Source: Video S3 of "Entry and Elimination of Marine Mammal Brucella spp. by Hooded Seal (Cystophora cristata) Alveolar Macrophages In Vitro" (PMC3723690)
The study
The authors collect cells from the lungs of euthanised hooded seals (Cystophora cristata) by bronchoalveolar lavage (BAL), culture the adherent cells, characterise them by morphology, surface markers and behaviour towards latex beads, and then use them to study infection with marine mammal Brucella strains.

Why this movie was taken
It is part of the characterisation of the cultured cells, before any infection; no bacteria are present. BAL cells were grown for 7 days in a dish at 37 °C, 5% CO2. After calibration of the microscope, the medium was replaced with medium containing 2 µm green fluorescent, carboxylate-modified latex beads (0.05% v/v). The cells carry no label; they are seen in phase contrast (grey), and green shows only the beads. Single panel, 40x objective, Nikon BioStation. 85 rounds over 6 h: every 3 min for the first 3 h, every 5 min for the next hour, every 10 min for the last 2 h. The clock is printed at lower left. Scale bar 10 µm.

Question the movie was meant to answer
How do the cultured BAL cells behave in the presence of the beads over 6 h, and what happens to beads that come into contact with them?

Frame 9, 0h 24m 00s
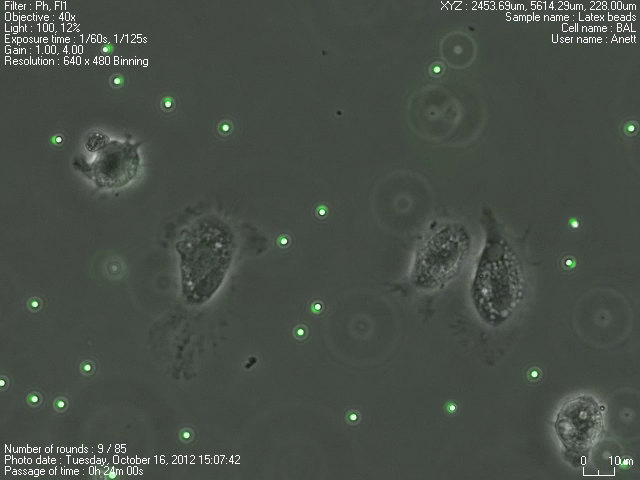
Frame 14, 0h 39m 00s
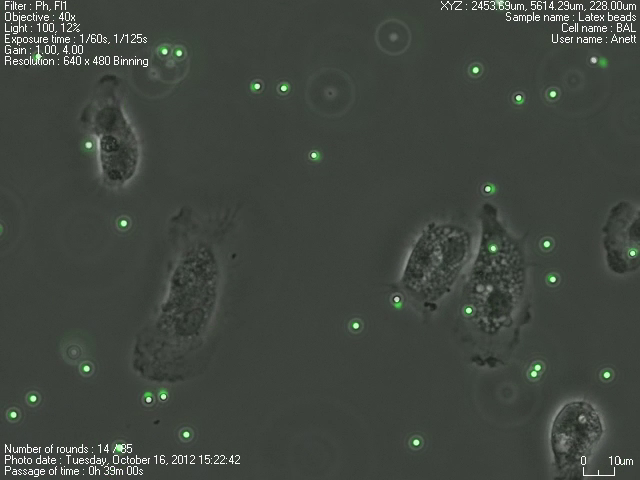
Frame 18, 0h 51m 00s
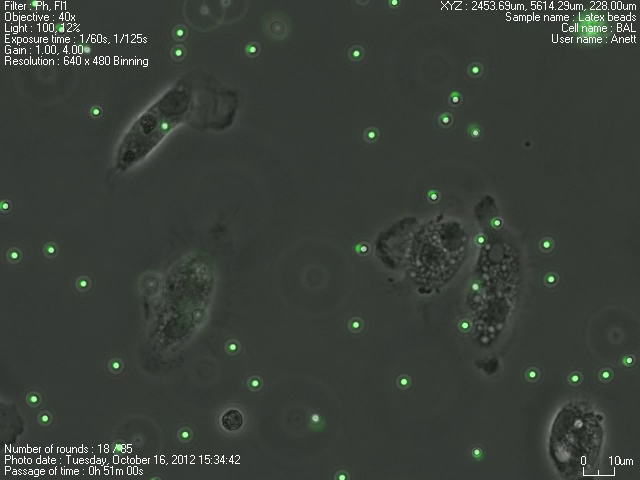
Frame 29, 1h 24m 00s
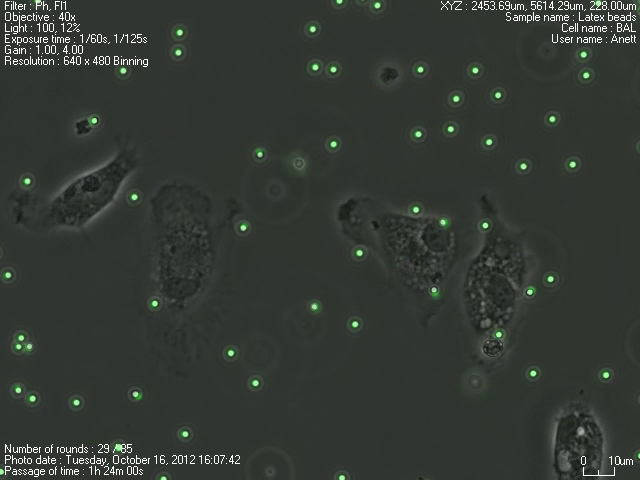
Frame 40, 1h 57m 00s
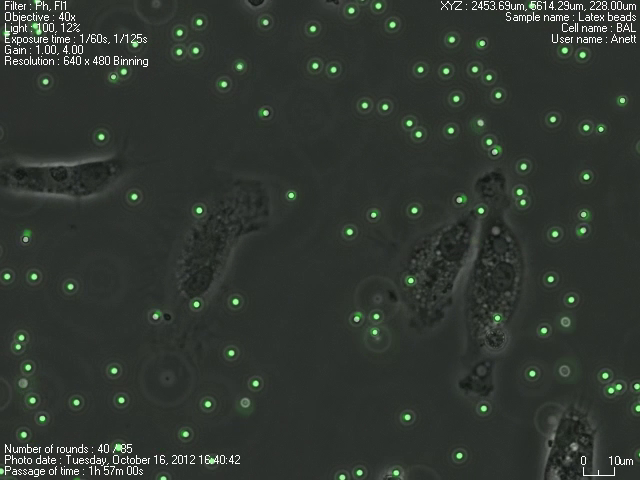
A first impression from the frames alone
Similar small granular cells meet two fates: rapid inclusion and darkening in one cell, about five hours of stalled surface attachment on another. Seen: a granular cell about 7 µm across touches the spindle cell at 0h24m, lies within its outline by 0h36m, and by 1h24m is a compact dark body that travels with the cell to 6h00m. A similar cell sticks to the vesicle-rich cell from about 1h03m and at 6h00m still has much the same size, granularity and bulging outline, despite being carried tens of µm. Inference: the first was engulfed and processed, while the second was bound but never sealed in. The lack of change on the vesicle-rich cell acts as an internal reference for 'not internalised'. Stalled engulfment, a live target resisting uptake, or a target or phagocyte lacking the right signals are all possible. The vesicle-rich cell may be too loaded with vesicles to finish, but this is a guess.

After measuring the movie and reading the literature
One dead cell eaten, a similar one carried
In one movie of seal lung macrophages, one macrophage took in a small granular cell within about 12 minutes and the swallowed cell darkened and shrank, while a similar cell stuck to a neighbouring macrophage was carried for about five hours almost unchanged.

This movie cannot test whether a small cell is sealed inside a macrophage, whether it is dead, or why uptake stalls: it has no membrane, viability or pH dye. What follows concerns three small granular cells in one movie, and no second field repeated it.

Macrophages bind a dead cell, wrap and seal it in, then digest it. One granular cell, about 6 µm wide, touched the spindle-shaped macrophage at 0h24 and lay within its outline by 0h33-0h36. Its brightness fell from 0.92-0.96 of background to 0.70-0.80 during the first two hours and to 0.52-0.67 afterwards, its granular texture faded, and its diameter fell to mostly 4.2-5.6 µm. An older, smaller dark body was already in this macrophage; it stayed steady while the new one darkened, so drift in the image is not the cause. Engulfment and digestion is the natural reading for this 1 of 3.

A second granular cell reached the vesicle-rich macrophage at 1h03-1h06. For nearly five hours it kept its granules and bright rim while carried along a path of at least 94 µm, bulging beyond the tail that held it. It most likely was bound but not sealed in. Evidence against this reading: its brightness fell by about 5% (p = 0.012), its size is only loosely measured, it overlaps the cell edge in the last three frames, and a body sealed in a thin process could also bulge and keep a rim.

A third granular cell sat on the elongated macrophage for the last 50 minutes and looked like the second, not the first.

The cause of the stall is untested. The idea that the vesicle-rich cell is too full to eat gains no support: beads over or touching it rose from about three at 3h to six at 6h, with none over the spindle cell in either frame, although beads need not all be inside. Position on the tail or a living target is as likely.

The paper's legend reports ingestion of dead cell debris by the spindle cell (rounds 10-15) and the elongated cell (rounds 80-85). The last frame is printed in Fig 4B with the second body visible and unmarked; I found no mention of it. Binding without uptake is known from perturbed or pooled cells, and quick uptake with slower digestion has been filmed. What remains new is one unrepeated cell held for five hours: a new case of a known kind.

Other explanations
1. B is inside a sealed but unprocessed phagosome (about 22%). For: overlap with the cell at f83-85, slight intensity fall. Against: strong halo and protrusion through f82; A changed within minutes to 2 h. Needs optical sections.

Causes of the stall (none tested, overlapping):
2. B is alive or dying differently and resists uptake (about 35%). For: intact round outline and shifting granules. Against: arrived round and unpolarised; a tumbling dead cell looks the same. Needs a viability dye.
3. Position on the thin trailing tail, away from a closing cup (about 35%). For: it lies on the narrow tail from about f58-82. Against: at f32-39 a ruffling process extends beside it and does not close.
4. Vesicle load blocks uptake (about 15%). Against: beads accumulate on this cell, and C on another cell is also unchanged after 50 min, though 50 min is short.

5. A's body is a pre-existing organelle or lies on top (about 5%). The older dark body is separate and present beforehand.
6. Illumination, focus or contrast drift causes A's darkening (about 3%). Against: B and the older dark body in the same frames.

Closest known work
Nearest: PMC3723690 (opened), the source: reports uptake of debris by the spindle cell. Left as new: body B's roughly five-hour attachment and the optical contrast with A.

PMC9789999 (opened): Wdfy3 loss impairs uptake but not binding and slows internalisation. Same: binding separable from uptake. Differs: knockout mouse macrophages, not one unperturbed cell over hours.

PMC4669813 (opened): Mer-mediated tethering and engulfment are separable. Same: tethered-not-engulfed state. Differs: scored in populations.

PMC7612538 (opened): fly macrophages take up corpses in about 5-7 min, acidify in about 25 min, corpses shrink; heavily loaded cells clear wound debris poorly. Same: A's course. Differs: in vivo, reporters; no five-hour surface-held target in the passages read.

PMC3728300 (opened): CD14 gives rapid tethering of dead cells; relevant as seal cells are CD14-positive.

PMC4669715 (not opened; abstract opening only): tethering receptors.

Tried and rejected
Automatic blob tracking of A jumped to other structures; replaced by hand seeds. Ring-fit diameters were biased near cell edges (A, f31-42) and when B was defocused. Hand seeds for the older dark body at f33-34 missed and are dropped. My first bead counts (1 to 5) used outlines that the overlay showed to be misplaced; replaced by counts by eye, about 3 to 6, a smaller relative rise. My first wording that B shows no trend was wrong: intensity falls slightly, p = 0.012. Texture correlation (A 0.62-0.94, B 0.51-0.83) does not separate tumbling from living granule motion. Halo alone does not prove an external position. Vesicle load as the cause is unsupported.

